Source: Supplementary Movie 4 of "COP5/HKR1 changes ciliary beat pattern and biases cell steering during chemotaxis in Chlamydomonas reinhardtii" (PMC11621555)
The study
The authors ask how this swimming alga, which has two cilia, behaves in gradients of ammonium, which ciliary beat patterns are involved, and which proteins take part. They compare wild-type and mutant strains in lane plates and in small chambers.

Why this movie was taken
It gives a whole-chamber view of the chambered coverglass used for the microscope assay. Left chamber: algae (green) suspended in nitrogen-free medium, between a bottom agarose block with ammonium (+N; 7 mM in the methods) and a top block without it (-N). The algae were kept in even white light for 10 min before loading. The strain is not stated; probably wild-type CC-125. Right chamber: deionized water and no algae, as a visual reference for diffusion from the bottom block; the blue dye is probably bromophenol blue, used elsewhere in the paper. There is no flow. Images every 5 min for about 2 h; clock in hours; scale bar 10 mm.

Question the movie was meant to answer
How does the distribution of algae in the chamber change over time, if at all, and how does this compare with the spread of dye in the reference chamber?

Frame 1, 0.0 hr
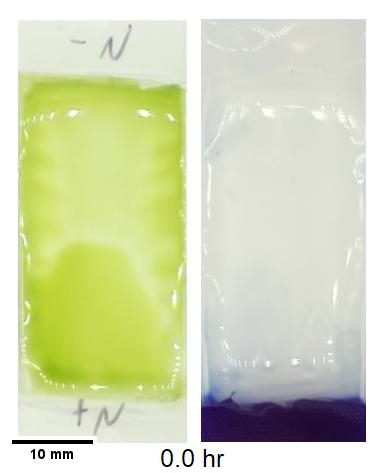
Each Chlamydomonas cell swims by beating two cilia in a breaststroke, and it steers by changing the balance, rate or waveform of the two beats. Ammonium is its preferred nitrogen source, taken up by membrane transporters and assimilated into glutamine and glutamate, so finding it matters to a cell placed in nitrogen-free medium. Here ammonium should spread from the +N block toward the -N block, and the experiment asks whether the population redistributes along that gradient. Single cells are not resolved; chlorophyll makes the suspension visible, so deeper colour means more cells in the light path.

The population is already uneven at clock zero. Cells form a dense dome reaching from the +N side to about mid-chamber, with a darker band close to that block, yet they are also dense along the side walls and beside the -N block, leaving the upper centre pale. Loading currents, menisci, or collective swimming and settling could produce this, and a fast early response cannot be excluded, so it is not yet evidence of attraction. In the cell-free reference, dye is mostly confined to its block, with a faint haze beyond it, so some solute had probably begun to escape by the first image. Later change must be judged against this uneven start.

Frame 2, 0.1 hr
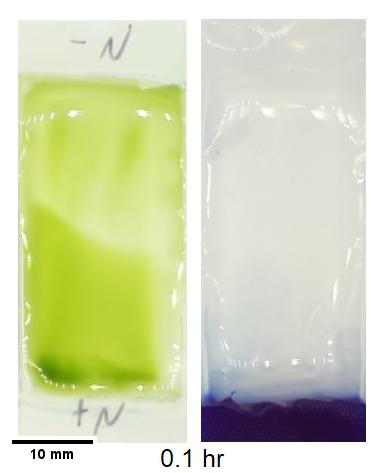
The algae are redistributing within minutes, and the clearest gain is beside the +N block: the band there has deepened sharply, most in one corner, while cells have thinned along the side walls and near the -N block. In five minutes ammonium should diffuse only about 1-2 mm, so this narrow band is where a chemical cue would be steepest. Its growth fits cells swimming in and staying, though the lopsided corner suggests that currents or settling also contribute.

The larger dense region probably needs another explanation. Its dome has become a slanted sheet that extends several millimetres further from +N on one side and has pulled away from the opposite wall, with its edge some 17-23 mm from the block, too far for freshly diffused ammonium. Swimming cells could cover this distance, but the coherent edge and new streaks near -N suggest collective flow such as bioconvection, or leftover loading currents. Dye in the cell-free chamber has barely advanced, so passive spread alone does not account for the rearrangement.

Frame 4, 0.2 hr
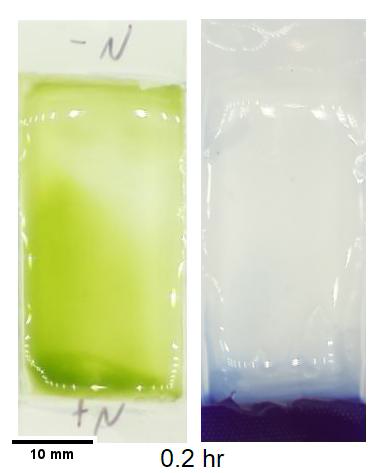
The band against the +N block has consolidated: it is broader and more continuous, now reaching the far corner as a sloping layer, while its densest corner has softened. Cells are therefore both persisting near the source and spreading along it, as expected if they accumulate where ammonium is available, though flow along the block could also even out the layer.

Elsewhere the population is mixing. The large sheet has lost its sharp edge and grades into the formerly clear strip along one wall, while the streaks near -N broke into patches and then faded. Random swimming can blur edges over several millimetres in ten minutes. However, the sheet's leading side advanced a few millimetres toward -N, away from ammonium, so slow circulation probably persists.

The reference dye hazes about 5-6 mm beyond its block, but some 4-5 mm of that was already present at clock zero. Some solute had therefore spread during loading, and my 1-2 mm for newly diffused ammonium may understate how far the cue already reaches.

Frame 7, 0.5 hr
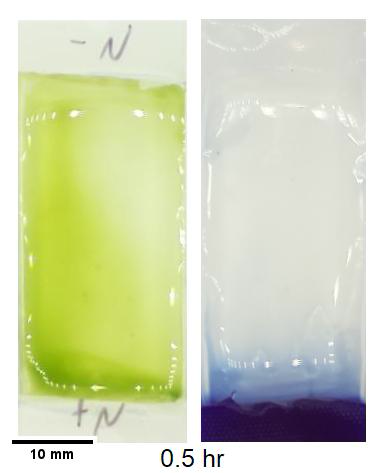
The cells beside the +N block are being held there rather than still piling up: the band stays in place with a recognisable sloping edge, but it has paled, slightly in its densest corner and more, by about a fifth, at mid-block. Freely swimming Chlamydomonas, turning at random, could spread roughly 9 mm in fifteen minutes, using a diffusivity measured elsewhere (PMC5471259), enough to erase a layer a few millimetres deep. Its persistence therefore points to retention, perhaps by ammonium-dependent changes in ciliary beating, although continued delivery by flow, or cells settled on or stuck near the block, would also maintain it.

The rest of the population is still evening out. The large sheet has paled and stretched along one side wall, its tip moving about 8-9 mm until it nearly meets the -N block, while the dense strip there has thinned. Random swimming could cover that distance, but a one-sided tongue suggests slow circulation as well. Thus no population-wide migration toward ammonium is evident yet. Reference dye is denser but still confined to roughly the nearest 7 mm, so any dissolved cue probably remains strongest near +N.

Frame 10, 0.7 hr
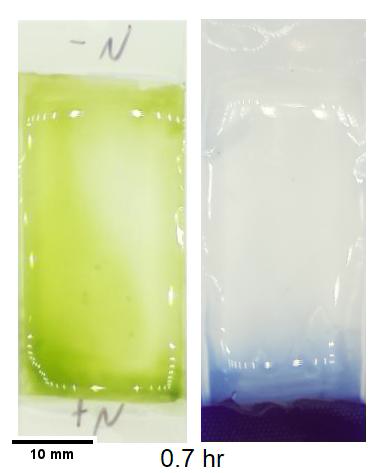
Cells are leaving the interior, so the population is concentrating at its margins, most of all toward +N. The sheet itself has paled, and the pale zone has pushed down along one side to within about 3-5 mm of +N, while the sheet's edge has become more gradual. Random swimming softens such an edge but would also fill the gap behind it, so directed swimming or circulation must be helping to clear it; simple evening-out does not fit.

The cells within about 10 mm of +N now make up roughly half of the visible population, slightly more than at 0.5 hr. They are shifting from mid-block toward the two corners: the middle has thinned, the old corner has become more diffuse but has not lost cells overall, and the opposite corner has gained cells that extend up the side wall and into a fringe about 1 mm wide at the block's margin. This fits cells from the interior staying near ammonium, but flow along the block could carry them to the corners. Cells also look slightly denser near -N, which attraction alone does not predict. The reference dye has deepened and its edge has advanced about 1 mm, so passive solute spread does not mirror this rearrangement.

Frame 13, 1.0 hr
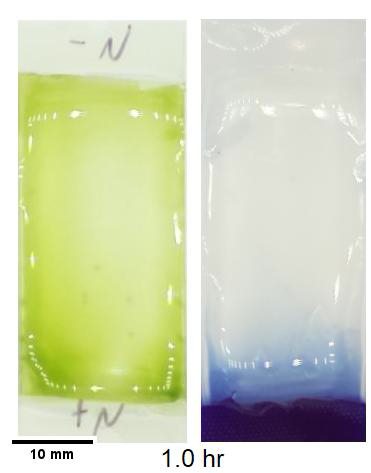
The population is losing its one-sided sheet and becoming a pale interior bordered by denser cells. The sheet has thinned and its edge has largely dissolved, while cells have gained along the formerly clear wall and beside -N. Random swimming could erase the boundary, probably helped by circulation.

The layer near +N persists, but is becoming cup-shaped: cells have increased in the newer corner and up its wall, while the old dense corner has softened and the layer's middle has thinned by more than a quarter. Retention near ammonium can explain the surviving bias toward +N, but not its preference for corners. Chlamydomonas is known to gather along surfaces, and circulation could also carry cells there; changing liquid depth may exaggerate the contrast. The reference dye shows no matching rearrangement and its edge has advanced only about 1 mm, so passive diffusion alone is insufficient, but attraction is still not isolated from flow.

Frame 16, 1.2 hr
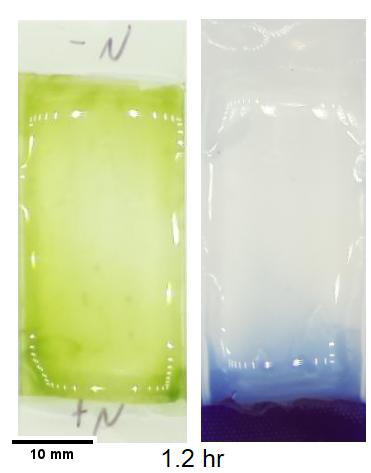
The population is losing some of its bias toward +N: cells are dispersing from the dense core of the old corner mass, the opposite corner has also thinned, and others gather beside -N, where the suspension has deepened in uneven patches. The share of cells within 10 mm of +N has fallen from about 48% to 45%, while the share beside -N has risen from 15% to 18%. The old corner is still the densest side overall, but its peak has dropped by about a third and its cells now lie mainly along the wall. A core that disperses this fast was probably not all settled or stuck, so retention there looks weaker, although many cells remain.

As that core thinned, cells at its edge formed a narrow streak reaching several millimetres inward from the wall, which then curled at its inner end. Random swimming would blur such a filament, so circulation is probably drawing it out. Bioconvection, in which upward-swimming cells make the fluid unstable and sink in plumes, is a good candidate; sideways differences in cell density can also drive flow (PMC13014229), and either could carry cells to -N. Reference dye advances only slightly, without such filaments, though cell-free water cannot reveal cell-driven flow.

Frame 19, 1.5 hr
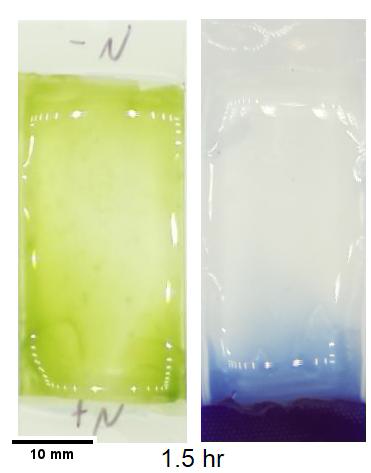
Within the +N end, cells are moving from the old corner to the opposite one and from the block face to a zone several millimetres out. The opposite corner's compact mass has gained more than a quarter in density, spreading inward and roughly 8-10 mm up the wall. The old corner and the middle of the block have each lost about 15%, and only the old mass's outer edge, where the filament lies, has gained. The bias toward +N has recovered only slightly, from about 45% to 46% of cells within 10 mm, because the layer against the block has thinned while the zone 3-10 mm away has filled. The upper interior on the gaining side and the patches near -N have also thinned, so some of these cells probably came from there.

Cells now lie within the depth reached by the reference dye, whose edge has advanced to about 11 mm, so a flatter, deeper ammonium gradient could be drawing them outward from the block. However, a paler wedge separates the two masses at mid-block, where ammonium should also be available, so attraction alone does not explain the pattern. The filament opens into a wide hook and then a tighter loop, changing shape every five minutes, although swimming should blur it; circulation must keep redrawing it. Probably ammonium-biased swimming and bioconvection act together, one favouring +N and the other shaping where cells collect.

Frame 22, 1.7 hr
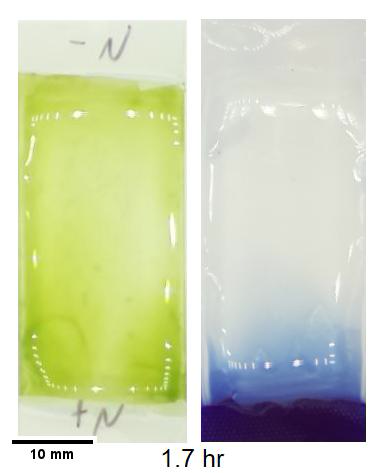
Cells are filling the gap between the two corner masses, so the layer along +N is becoming more continuous. Density at mid-block has risen by about a fifth and the opposite corner by a tenth, while the old corner has barely changed; the paler wedge is narrower but still only about 60% as dense as the corners. This weakens my earlier objection that mid-block stayed poor in cells despite available ammonium. Sideways spread or flow from the opposite corner could fill the wedge too.

The +N end has not gained on the whole population: it still holds about 46% of the cells, because the interior became denser as well. The strip beside -N lost cells, from about 17% to 15%, so some probably moved into the interior. That shift is in the direction expected for attraction, but swimming at random out of a dense strip would look the same. The looped filament recurs in nearly the same place through this interval, and a fainter streak persists in the opposite corner. Swimming cells should cross such thin structures within a minute, so circulation, probably bioconvection, must keep supplying them. The edge of the reference dye has advanced less than 1 mm and shows no such filaments.

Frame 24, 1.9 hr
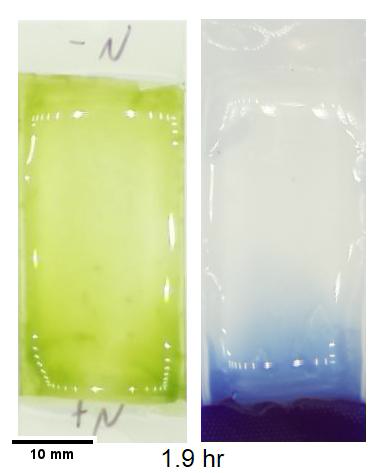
The population is strengthening its bias toward +N again: both corner masses have gained close to the block, the +N end now holds about 48% of the cells, and cells have thinned along the old corner's wall farther out. The layer is nearly equal on its two sides but not even along the block, since mid-block is still only about 60% as dense as the corners. Some cells from the wall and interior probably joined the layer. The strip beside -N is patchier but no denser overall, so a share of the population still shows no response.

Over ten minutes the looped filament broke up and flattened, leaving a short straight streak that reaches inward from the wall, much like the one from which it first formed. The circulation feeding it was therefore less steady than I suggested at 1.7 hr, and the enrichment changed little as the filament changed shape. That fits cells attracted to or retained near ammonium, but corner trapping would look similar. The reference dye has advanced under 1 mm, to about 12-13 mm, and remains a smooth gradient, strongest near +N. The net bias fits ammonium-guided accumulation, but without an algal chamber lacking ammonium, this movie cannot exclude bioconvection or corner trapping.

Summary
Each Chlamydomonas cell swims with two cilia and can steer by altering their beats. Chlorophyll shows where the population collects while ammonium should be spreading from +N. Cells began unevenly, with a dense dome reaching mid-chamber (0.0 hr). Within 0.1-0.2 hr a narrow, dense band formed beside +N while the dome became a one-sided sheet, probably carried by loading currents or bioconvection. The sheet stretched toward -N by 0.5 hr and had largely dissolved by 1.0 hr, leaving a pale interior and cells along the walls and in the +N corners. About 34% of the visible cells lay within 10 mm of +N at the start, 46% at 0.2 hr and 50% at 0.7 hr. This fell to 45% at 1.2 hr as both corners thinned, stayed near 46% while cells moved from the old corner to the opposite one, and reached 48% at 1.9 hr. The final layer was nearly equal on both sides but cup-shaped, its middle about 60% as dense as its corners. The likeliest account is ammonium-biased swimming or retention, superimposed on fluid circulation that repeatedly reshaped the population.

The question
The movie answers partly. The algae do redistribute toward +N, but most of the gain came in the first 15 min: the suspension against +N was as dense as that beside -N at 0.0 hr, about three times denser at 0.2-0.5 hr, 1.6-1.7 times at 1.2-1.5 hr and twice at 1.9 hr. Dye instead spreads smoothly outward, its edge lying about 4-5 mm from the block at 0.0 hr, 7 mm at 0.5 hr, 9-10 mm at 1.0 hr and 12-13 mm at 1.9 hr. The square of this distance grows steadily with time, as in diffusion, though several times faster than the published coefficient predicts; weak mixing or the optical measure could explain this (PMC10319813 reports a similar excess). Cells gathering toward the source while solute spreads away from it cannot be passive diffusion of cells, and fits attraction or retention. In related dish assays paralysed cells hardly accumulate and swimming strains do, but over hours (PMC10319813), so the minutes-scale gain here may owe much to flow. A companion movie of CC-125 beside an ammonium source shows why: at 60-70 s the cells drift together toward the source at about 50-70 µm/s, in a coherent pattern that looks more like moving fluid than independent steering. The uneven start, persistent cells near -N and lack of an algal chamber without ammonium leave circulation and trapping possible. Ciliary beating is not visible in this movie.

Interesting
First, the early band was narrow and dense (0.2 hr), whereas the late layer was broader and paler (1.9 hr). Cells may track a gradient that flattens as ammonium spreads, or they may adapt. Consumption seems less necessary, since an ammonium-uptake mutant still accumulates in the dish assay (PMC10319813). Confidence is low, because flow could do this. Measuring ammonium and cell density together, with fresh ammonium added late, would test it.

Second, a streak formed near the old corner by 1.2 hr, opened into a hook and loop that changed shape between images, and became a short straight streak again by 1.9 hr. Circulation almost certainly shaped it, and bioconvection is a moderately likely driver; dense patches of Chlamydomonas are known to drive convection rolls (PMC13014229). Tracer beads with swimming and paralysed cells, at several densities and liquid depths, would show whether swimming drives the flow.

Third, cells persisted beside -N, and their share rose from 10% at 0.2 hr to 18% at 1.2 hr before easing to about 15%. They could be nonresponders, light-guided or surface-trapped; I cannot tell which. Retesting cells collected from each end, and using red light, swapped blocks and two -N blocks, would separate these.

